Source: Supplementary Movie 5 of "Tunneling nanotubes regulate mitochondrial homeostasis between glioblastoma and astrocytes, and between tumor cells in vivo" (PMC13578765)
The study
The authors film human glioblastoma cells, alone or with mouse astrocytes, and tumours in living mice. They study tunneling nanotubes (TNTs), thin membrane bridges between cells, asking what cytoskeleton they contain and whether mitochondria move through them.

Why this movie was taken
To sort TNTs by cytoskeletal content, the authors made cells carrying three probes at once, and this movie belongs to the check on how such cells behave in mitosis. It shows live U251 cells (human glioblastoma line) in flat 2D culture, with no drug treatment stated. Red is mito-dsRED (mitochondria), blue is LifeAct-BFP2 (F-actin), green is GFP-tubulin (microtubules). Single merged panel, spinning-disk confocal. The printed clock runs from 00:00 to 02:22; its unit is not labelled, but hours:minutes is likely. The frame interval is not stated for this movie. Scale bar 20 µm.

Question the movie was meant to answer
How do cells expressing all three probes behave during mitosis, and what, if anything, links them to their neighbours meanwhile?

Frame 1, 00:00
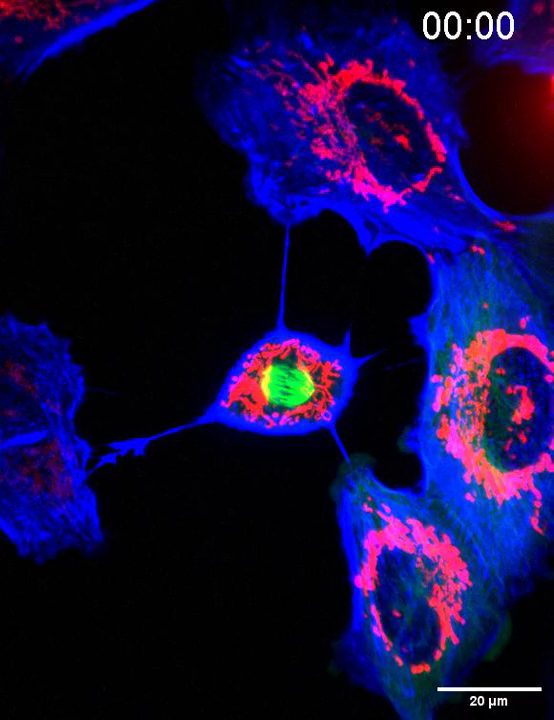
A glioblastoma cell is dividing while thin actin-rich processes still run from it to its neighbours. U251 cells can share tunneling nanotubes, membrane bridges held up by F-actin, sometimes with microtubules that could serve as tracks for mitochondria. At mitotic entry, cells generally dismantle their interphase microtubule array to build a spindle, and round up by loosening adhesions and stiffening the actin cortex. The movie tests whether cells carrying all three probes can divide, and what becomes of their links when tubulin is redeployed.

The central cell is probably in metaphase: GFP-tubulin is concentrated in a compact bipolar spindle about 11 µm long, crossed midway by dark gaps where unlabelled chromosomes probably sit. Its mitochondria are excluded from the spindle and packed around it, inside a LifeAct-rich cortex, whereas the interphase neighbours keep theirs around the nucleus. The right and lower neighbours have a dimmer, dispersed tubulin signal; the upper and left ones show almost none, so they probably lack the tubulin probe.

The cell is only partly rounded, drawn out where processes leave it. Three reach toward the upper, left and lower neighbours and a fainter one runs to the right neighbour, with LifeAct but no evident tubulin or mitochondria. Weak tubulin could be lost beside the bright spindle, and microtubules entering from the upper or left neighbour would go unseen. The processes may be nanotubes or retraction fibres left during rounding; the ragged, flattened left one looks more substrate-attached. Cytoplasmic continuity cannot be judged here.

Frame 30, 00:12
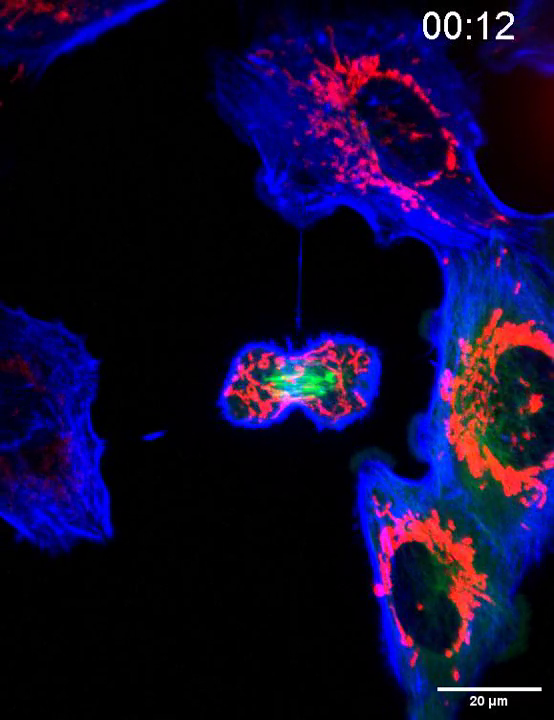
The dividing cell has left metaphase and begun cytokinesis while losing most, but not all, of its visible links. The spindle stayed compact until about 00:04, had lengthened by 00:06, and by 00:12 GFP-tubulin bundles span a midzone where the cortex pinches in from both sides. Anaphase to furrowing in under ten minutes is normal for human cells, so the clock does read hours:minutes. The furrow is probably closed by a RhoA-driven actomyosin ring positioned by the midzone. Mitochondria now lie in both halves, so both daughters should inherit them.

The links to the left and lower neighbours thinned and became discontinuous, the left one leaving an isolated LifeAct-positive remnant. The faint link to the right neighbour also broke up after 00:08. Cortical contraction may have pulled them apart, though rising out of focus could hide some. The straight upper link persists, thinner, ending close to the furrow, still without evident tubulin or mitochondria, so it probably relies on actin rather than microtubules.

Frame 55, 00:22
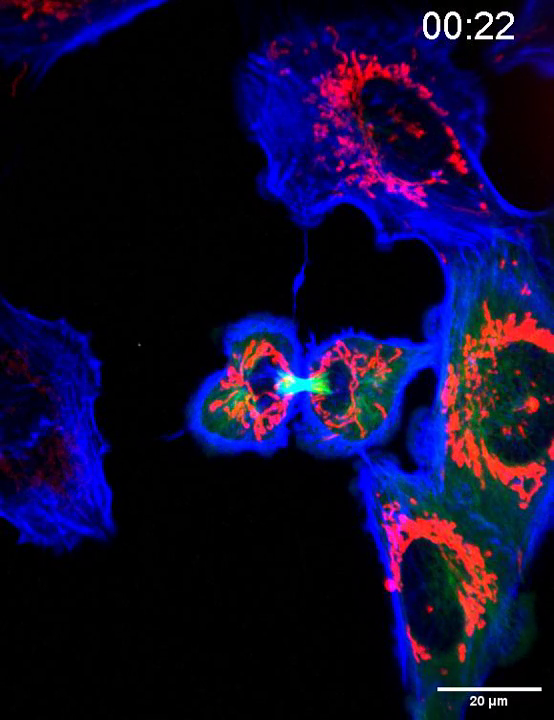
The daughters have almost finished separating and are already spreading back onto their neighbours. By 00:16 the furrow had closed around the midzone, gathering GFP-tubulin into a short intercellular bridge where LifeAct overlaps it, probably actin left by the contractile ring. This sister bridge is the only link with clear microtubules, and abscission is not visible. Weak tubulin now fills both daughters, and by 00:22 rays spread through each from beside its dark nucleus, so interphase arrays are regrowing. Mitochondria surround dark ovals, probably reforming nuclei.

As cortical tension presumably falls, the right daughter's thin LifeAct process at 00:16 widens into a broad contact by 00:22, and a short process reaches the lower neighbour. The left daughter's edge rejoins the isolated left-hand remnant at about 00:18 and advances along it. In other human cells retraction fibres guide daughters back over the mother's footprint (PMC7614879), so respreading along these paths favours retraction fibres, and some earlier "losses" may have been thinning or defocus. The upper link persists, bent and carrying a LifeAct-positive swelling since 00:18, with no evident mitochondria; its lower end lies near the cleft, so which daughter holds it is unclear.

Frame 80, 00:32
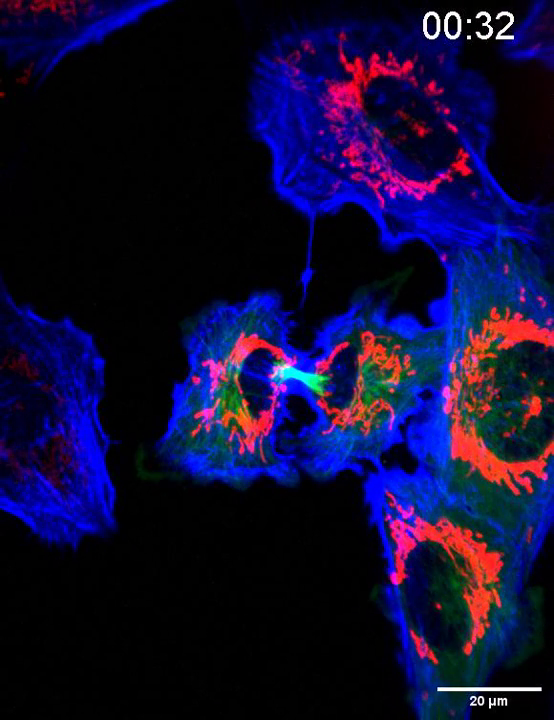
The daughters are flattening quickly into interphase shape while still joined by their sister bridge. The thick LifeAct rim gives way to wide, ragged lamellae with fine actin fibres, as expected when cortical contractility falls and Rac/Arp2/3-driven protrusion and adhesion take over (inferred). The process that rejoined the left daughter to the left-hand remnant shortens as her lamella advances, and by 00:28 the lamella has spread over it, strengthening the case that this was a retraction fibre. At 00:30–00:32 each daughter also puts out a lobe with diffuse GFP-tubulin but little LifeAct, the left one toward the left neighbour and the right one toward the upper neighbour: perhaps bleb-like cytoplasm with sparse F-actin.

GFP-tubulin radiates from a brighter spot beside each nucleus, opposite the bridge, probably the centrosome. Mitochondria spread outward over the same region, and the dark nuclei enlarge, consistent with chromatin decondensing and nuclear import.

The bridge narrows and tilts but keeps tubulin and LifeAct, so abscission is still not visible. Mitochondria gather at its mouths, with none seen crossing. Below it, the sisters' lamellae meet; whether they merely touch is unclear.

The upper link, still swollen and without evident tubulin or mitochondria, now fades out beside the left daughter's spiky edge, so its attachment remains uncertain.

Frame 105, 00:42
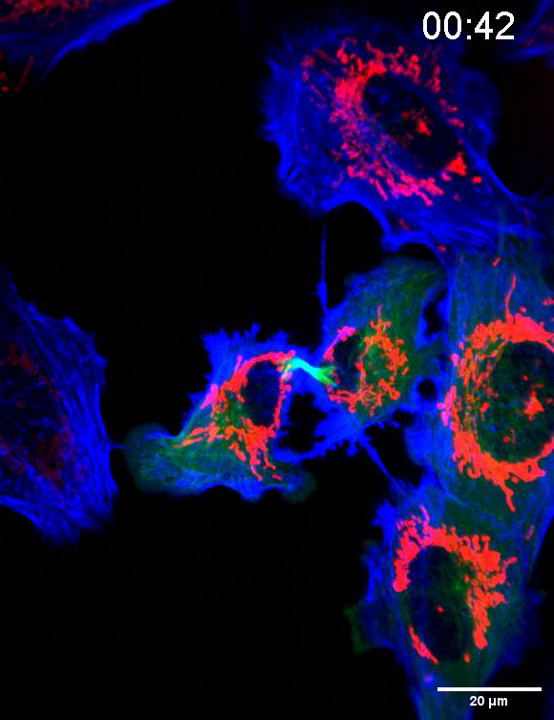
The daughters are now polarising and crawling apart while their sister bridge still holds. The left daughter pushes a broad lamella toward the left neighbour, and the right one spreads between the upper and right neighbours. Both lamellae grow out of the lobes that were poor in LifeAct at 00:32: tubulin is there from the start and LifeAct brightens over the following 6–10 minutes, so cytoplasm seems to enter before a dense actin network is visible. GFP-tubulin fills both lamellae, and mitochondria follow into the base of the left one, probably along regrowing microtubules. Opposite edges retract into LifeAct-rich spikes, presumably by actomyosin contraction.

The sisters' touching lamellae part from 00:34, so that contact was mostly adhesion rather than fusion, though a thin strand seems to span the gap again by 00:42. The bridge thins and bends but keeps its microtubules, so abscission is still not visible.

As the right daughter withdraws from the lower neighbour, their contact is drawn into a LifeAct strand without evident tubulin or mitochondria. Separating cells can leave nanotubes this way, but a retraction fibre would look the same. A fine process also spans to the left neighbour.

The upper link now meets the right daughter and shifts with it, making the right daughter its likely holder.

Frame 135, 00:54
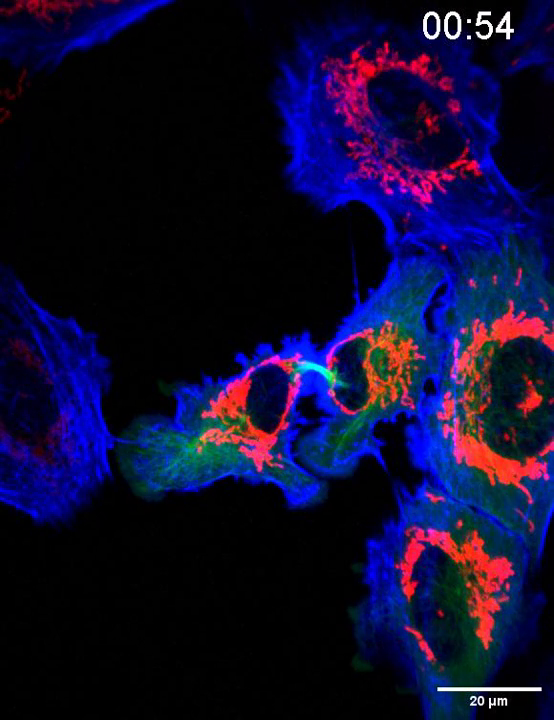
The right daughter is now spreading in a second direction, back toward its sister, so "crawling apart" no longer describes both cells. A small protrusion appears below its nucleus by 00:48 and grows into a broad lamella that nearly meets the left daughter's by 00:54. GFP-tubulin streaks become clear inside it only after it widens, so actin-driven protrusion probably leads and microtubules follow.

The strand that seemed to rejoin the sisters at 00:42 is gone by 00:48, leaving the bridge as their only clear link. It bows into an arc, probably slackened, but keeps tubulin and LifeAct; abscission is still not visible, and no mitochondria are seen inside.

The upper link slides sideways about 5 µm at both ends while staying straight, and fades. That suggests a taut process free of the substrate, favouring a nanotube over a retraction fibre, though openness remains untested. The strand to the lower neighbour also persists, shortened, and neither shows evident tubulin or mitochondria.

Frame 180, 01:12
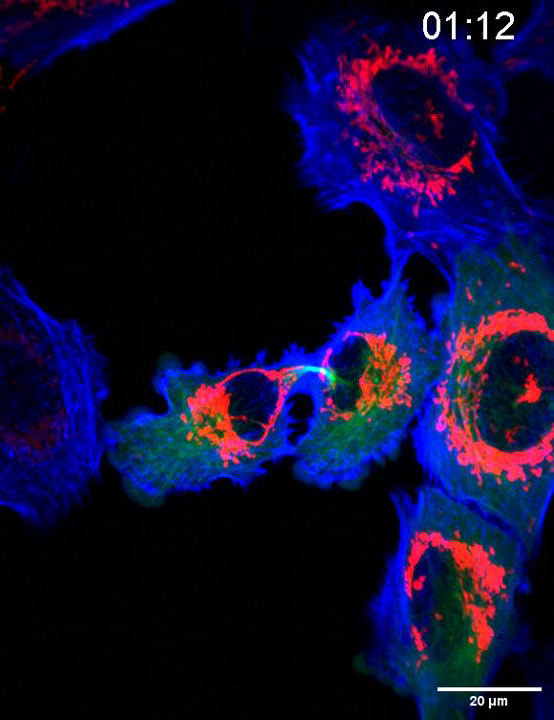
The daughters are rearranging their contacts: actin-only links go while the microtubule-containing sister bridge lasts. The strand to the lower neighbour goes first, thinning to separate stubs by about 00:58. The upper link loses most of its LifeAct signal by 01:00, as the right daughter's upper lamella starts shrinking into LifeAct-rich spikes, but a faint blurred strand still meets one of these spikes until about 01:10. LifeAct in the cell bodies does not fall with it, so bleaching is not the cause; the upper link is not seen snapping, and thinning, reabsorption and rising out of focus all remain possible. As a gap opens toward the right neighbour, a thicker LifeAct process still joins the right daughter to the upper neighbour, probably the remnant of their broad contact. By 01:12 a narrow GFP-tubulin streak runs up into it, so this link is not actin-only on the daughter's side.

The bridge straightens by about 01:02 and thins, suggesting renewed tension. Its tubulin still fans into the right daughter, and abscission is still not visible. Mitochondrial tubules from the left daughter now enter the bridge's tapering neck, and others sit at the right mouth; none is seen crossing, perhaps because the packed midbody blocks them.

Below, the right daughter's lamella broadens with microtubules, and spiky edges bring the sisters back into contact by 01:12. The left nucleus widens, consistent with continued flattening.

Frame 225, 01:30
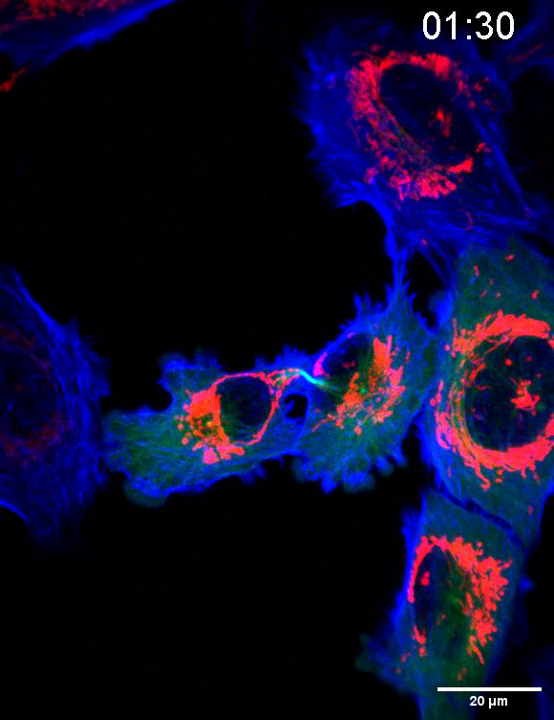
The sisters are turning their new contact into a broad adhesion while the microtubule bridge above it still holds. Their spiky edges meet along a lengthening front, and the gap beneath the bridge shrinks to a rounded hole by about 01:20. A LifeAct seam remains where the lamellae meet, so they are probably touching or overlapping rather than fusing; cadherin-type adhesion could hold them, but is not tested here.

From about 01:20 the bridge bends and tilts down into the right daughter, perhaps carried by that cell's spreading. It keeps tubulin and LifeAct, and abscission is still not visible. Mitochondria stay at its left neck and beside its right end without a visible crossing; the bright overlap there until about 01:20 is a tubule of the right daughter lying across the bridge's end, and the two then separate.

The right daughter's compact mitochondria loosen into longer tubules reaching toward its lower lamella, probably along its microtubules, and a faint mito-dsRED patch appears over its nucleus from about 01:18. Its LifeAct process to the upper neighbour persists, with a GFP-tubulin streak reaching part-way up it by 01:20 but no mitochondria. The tubulin stops short of the neighbour, so this is probably a microtubule-supported protrusion of the daughter rather than an actin-only bridge.

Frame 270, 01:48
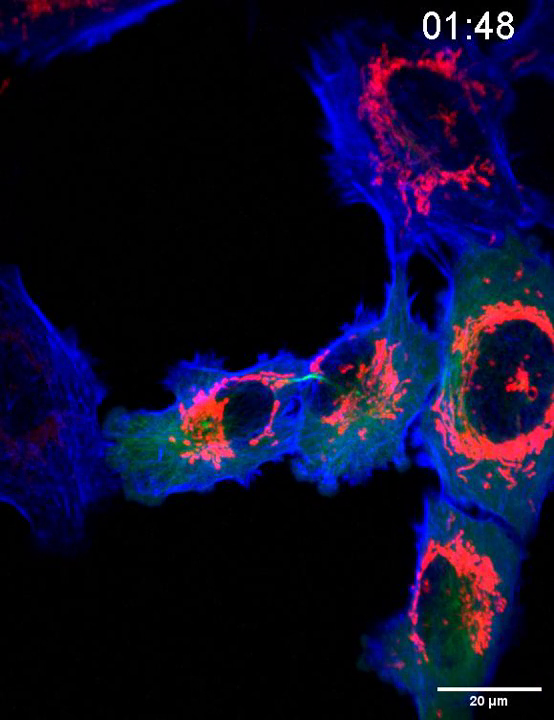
The sisters are closing the gap between them, while the bridge shortens and loses some of its tubulin. Their lamellae squeeze the hole beneath it to a small slit by 01:48, leaving a LifeAct seam, so contact is still adhesion or overlap rather than proven fusion. The bridge straightens by about 01:38, then kinks upward near the right daughter from 01:44. Its GFP-tubulin becomes shorter and dimmer, though rays still enter the right daughter. This could be the microtubule thinning that precedes abscission, but tilt, defocus or bleaching would look similar, and no cut is visible. Mitochondria from the left daughter extend further along its neck, still without a visible crossing.

The right daughter's mitochondria disperse further into separate tubules, consistent with interphase microtubule tracks. Its process to the upper neighbour widens as the cell body spreads into it. GFP-tubulin now occupies most of that process with fine lengthwise streaks, probably microtubules, while the stretch nearest the upper neighbour stays LifeAct-rich and almost tubulin-free. No mitochondria are seen along it.

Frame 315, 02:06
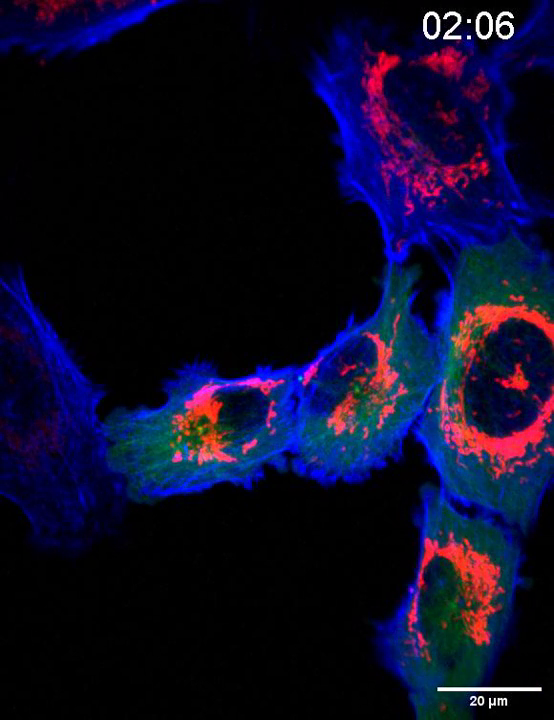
The sisters are losing the microtubules that joined them, the clearest sign yet that abscission has started. GFP-tubulin disappears first from the bridge's left arm, by about 01:54, then fades from the right arm after 01:56, leaving by 02:06 a dot at the sister seam, probably the midbody. This order makes defocus or bleaching less likely. In HeLa cells ESCRT-III recruits spastin to cut the microtubules beside the midbody, on average 90 min after furrowing, while the membrane is cut separately and about 3 h later (PMC10908825). The left arm here goes some 100 min after furrow closure, so this is probably the microtubule cut; the membrane may still be continuous. No mitochondria are seen crossing before the tubulin goes.

Tubulin now fills the right daughter's upper process right up to the upper neighbour, small tubulin-positive lobes appear near its tip from 02:02, and a mitochondrial tubule enters its base by 02:06. Another mitochondrion sits just across the contact, inside the upper neighbour since about 02:00. That neighbour still shows almost no GFP-tubulin, and the signal ends sharply at a LifeAct-rich junction, which suggests a protrusion abutting it, with no visible transfer or sign of an open channel.

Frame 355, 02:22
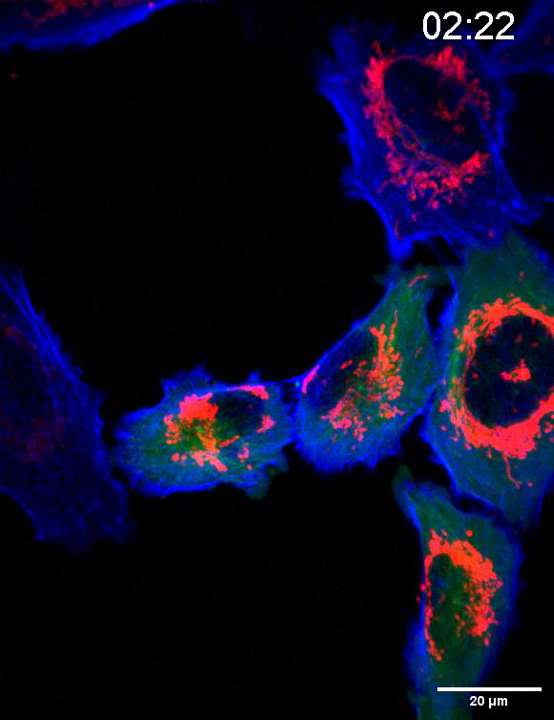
The sisters keep their adhesion while the midbody persists as a compact GFP-tubulin dot at its upper end. No microtubule bundle reappears on either side, so the microtubule cut is lasting; the membrane cut, which may come much later, is not resolved. Mitochondria flank the dot without a visible crossing, and a LifeAct seam still separates the cells.

The daughters behave like interphase cells. The left one draws back from the left neighbour, opening gaps along their contact, probably by actomyosin contraction. The right one broadens its upper process into cell body, and by 02:22 a mitochondrial tubule lies near its tip, below the LifeAct-rich junction. That link has become an ordinary protrusion rather than a nanotube, with no transfer seen. One of its tip lobes reaches sideways to the right neighbour by 02:10 and stays there, enclosing a hole between the two cells; both carry tubulin, so this movie cannot tell contact from continuity.

From about 02:10 the lower neighbour extends toward the right daughter, without evident contact. Its tip, like these lobes and a new one under the left daughter, carries diffuse GFP-tubulin but little LifeAct, perhaps bleb-like cytoplasm with sparse F-actin; soluble tubulin there need not mean microtubules.

Overall, triple-labelled cells can divide, and only the sister bridge showed clear microtubules running from cell to cell.

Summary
A U251 glioblastoma cell redeploys its cytoskeleton to divide while F-actin maintains some links to its neighbours. At 00:00 its microtubules form a metaphase-like spindle, mitochondria surround it, and LifeAct-positive processes reach four neighbouring cells. The spindle elongates by 00:06, the cortex furrows by 00:12, and by 00:16 tubulin is gathered into an intercellular bridge, with mitochondria in both daughters. The daughters then flatten, regrow interphase arrays and spread partly along earlier processes, suggesting that some were retraction fibres. The upper link outlasts furrowing, slides about 5 µm sideways at 00:42–00:54, dims strongly by 01:00 and is lost after about 01:10. New actin links form as contacts are drawn out, then disappear or fill with tubulin and widen into cell body. The sisters first move apart, then adhere along a broad front from about 01:12. Their bridge loses microtubules between about 01:54 and 02:06, leaving a probable midbody remnant. This is probably the microtubule cut, which in HeLa cells comes some 3 h before the membrane cut (PMC10908825), so the sisters may still share a membrane. At 02:22 both daughters look like interphase cells.

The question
The movie answers this partly. One triple-labelled cell progresses from metaphase to two spreading daughters that both contain mitochondria (00:00, 00:32, 02:22), so the probes do not prevent division; subtle delay cannot be judged from one cell without an unlabelled control. During mitosis, thin LifeAct-positive processes without evident tubulin or mitochondria link it to its neighbours (00:00), and the upper one survives cytokinesis (00:32, 00:54). It may be a nanotube, but cytoplasmic continuity is untested and weak tubulin could be missed; the upper and left neighbours show almost no GFP-tubulin, so their own microtubules would be invisible. The only link with clear microtubules from cell to cell joins the sisters (00:32–01:48): it is a cytokinetic bridge. The right daughter's later process to the upper neighbour also takes in tubulin (from about 01:12), but this ends at the junction. No mitochondrion visibly crosses any link.

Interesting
1. The upper link, initially on the mother, ends up on the right daughter and slides at both ends (00:42–00:54). Division may assign a connection to one sister. Its persistence is fairly certain; its final attachment and nanotube identity are less so. Z-stacks with a membrane dye, plus photoactivated cytoplasmic GFP, would test both.

2. Left-daughter mitochondria extend into the bridge neck before its microtubules vanish (01:12–01:48). They may follow bridge microtubules and stop at the midbody, or fuel local remodelling. Their position is fairly certain, their function speculative. Photoconverting mitochondria in one sister, with ESCRT-III and membrane markers, would test passage and its timing relative to scission.

3. Mito-dsRED marks patches over the upper and right neighbours' nuclei throughout, and only small dots over the lower one's. The newborn nuclei start dark (00:32, 00:54), but the right daughter's gains a faint patch at about 01:18 that becomes bright, elongated and briefly branched (01:36–02:04). That behaviour suits mitochondria lying above or below the nucleus as the cell flattens; the right neighbour's compact, lasting patch could instead be mislocalised nucleolar probe or mitochondria in a nuclear fold. The pattern is clear, its cause uncertain. Z-stacks with nucleolar, lamin and TOM20 markers would distinguish these.

